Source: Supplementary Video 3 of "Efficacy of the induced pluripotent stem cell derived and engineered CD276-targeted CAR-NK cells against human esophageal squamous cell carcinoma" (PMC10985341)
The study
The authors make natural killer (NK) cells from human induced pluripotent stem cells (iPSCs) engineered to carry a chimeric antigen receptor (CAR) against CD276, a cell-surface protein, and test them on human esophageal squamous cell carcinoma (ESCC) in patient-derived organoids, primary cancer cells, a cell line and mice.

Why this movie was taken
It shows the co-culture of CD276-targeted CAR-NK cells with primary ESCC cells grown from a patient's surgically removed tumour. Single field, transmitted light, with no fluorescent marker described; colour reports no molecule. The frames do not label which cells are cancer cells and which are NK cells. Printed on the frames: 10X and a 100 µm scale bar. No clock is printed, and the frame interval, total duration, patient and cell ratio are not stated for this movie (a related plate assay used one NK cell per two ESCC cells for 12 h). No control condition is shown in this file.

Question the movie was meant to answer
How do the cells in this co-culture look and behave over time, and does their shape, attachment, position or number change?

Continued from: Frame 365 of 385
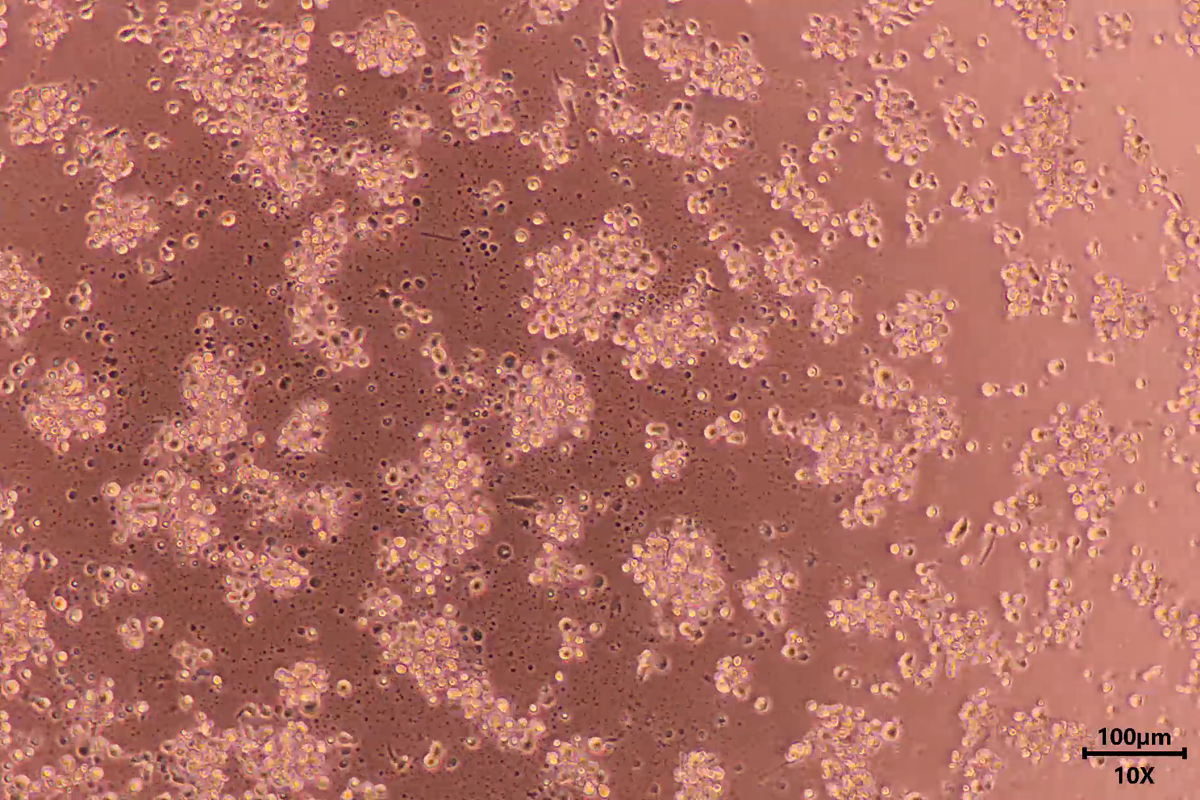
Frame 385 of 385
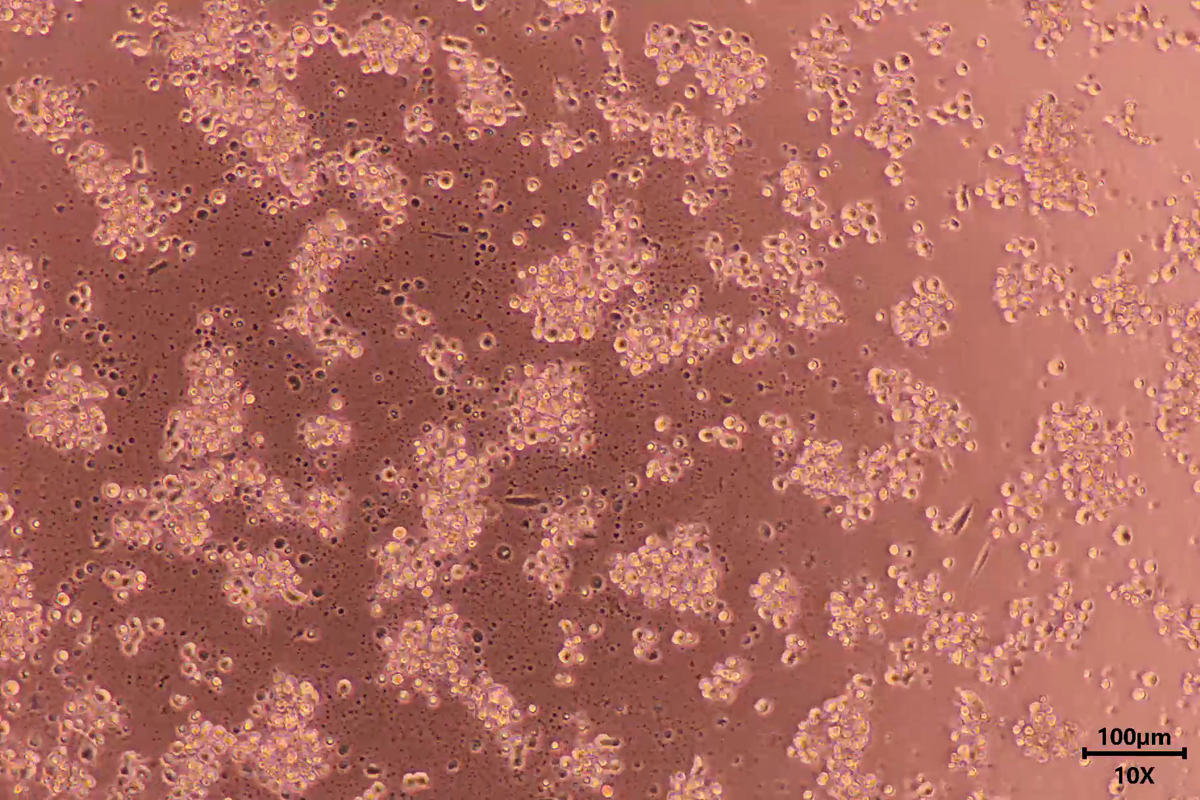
The co-culture ends with nearly all of its original spread-cell network lost, but islands of round cells, probably mostly NK cells, still exchange partners. Two upper-left clumps fuse into a diagonal cord and two lower-left clumps merge late, while below centre the narrow link between the long column and the diagonal band thins and parts. The neighbouring broken column rejoins, so these contacts remain reversible.

Anchorage is still being lost: left of centre, a smooth tapered body shrinks into a small round cluster, and near the top the thin process and angular cell retract or are covered. Yet the dark spindle between two islands persists throughout, and two slender cells on the right remain stretched. The upper-left rod is also still there, though it need not be a cell.

Overall, progressive, uneven detachment fits cytotoxic injury with incomplete clearance. Without a control, cell identities or a death marker, this movie cannot assign the loss to the CAR, and death inside islands remains inferred.

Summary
Anchored spindle cells, probably ESCC cells but possibly including tumour fibroblasts, hold themselves stretched between adhesions. Round, loosely attached cells, probably mostly NK cells, move over them. No clock is printed, so times are frame numbers.

At frame 1 the spindles form aligned bundles with round cells scattered over them. By frame 14 the round cells clump on the bundles and gaps open. From frames 38 to 129 the network pulls apart into strands and knots, as expected if contractile tension outlasts failing adhesions. Some cells shrink slowly; others let go within one to three frames, as near frames 69, 192 and 279. By frame 201 most of the stretched network is gone or hidden under packed round cells, and small granules are widespread in the clearings. From frames 226 to 385 the last links fail and compact islands remain, repeatedly fusing and splitting, probably through adhesion and motility among round cells. A few slender cells are still stretched at frame 385. Cytotoxic injury fits this course but is not proven.

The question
The movie partly answers its question. Shape, attachment and position clearly change: spread, aligned spindles (frame 1) retract into strands and knots (frames 38–129), then give way to separate islands (frames 201–385). Round cells go from scattered to tightly clustered. Visible spindle number falls to a few, but clumps hide cells, so the true loss is unknown. Round-cell number cannot be judged reliably either, because the cells pile up.

The movie does not show whether CAR recognition of CD276 caused this. It has no tumour-only or unmodified-NK control, no cell identity label and no death marker, so natural killing, intrinsic contraction and culture stress remain possible. The companion movie of the KYSE150 line also shows a spread layer giving way to crowded round cells and clearings, but it is not a control.

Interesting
First, loss of reach can be partly reversed before it becomes abrupt. One spindle lost an arm and was covered by round cells by frame 38, lengthened by about 15 µm by frame 65, and collapsed at frames 68–70. Sublethal hits may add up before adhesions fail, as shown for cytotoxic T cells attacking solid-tumour cells (PMC8410835). Confidence: moderate for the behaviour, low for the cause. Test: image labelled targets with calcium, membrane-damage and caspase reporters, counting NK contacts.

Second, a few slender cells outlast the network, including a dark spindle between two islands (from about frame 286 to 385). Survivors may have low CD276 or lack lasting contact, or be fibroblasts. Fibroblast identity alone would not explain escape, since tumour fibroblasts in several other cancers carry CD276 (PMC12513961). Confidence: high for persistence, low for explanation. Test: stain survivors for CD276, epithelial and fibroblast markers, with a viability dye.

Third, granules in the clearings become several-fold denser between about frames 65 and 255, alongside network loss, then level off. They could be apoptotic fragments, vesicles or settled debris. Confidence: moderate for timing, since focus and compression affect visibility, and low for origin. Test: label each cell type's membrane, add annexin V, and include single-culture controls.

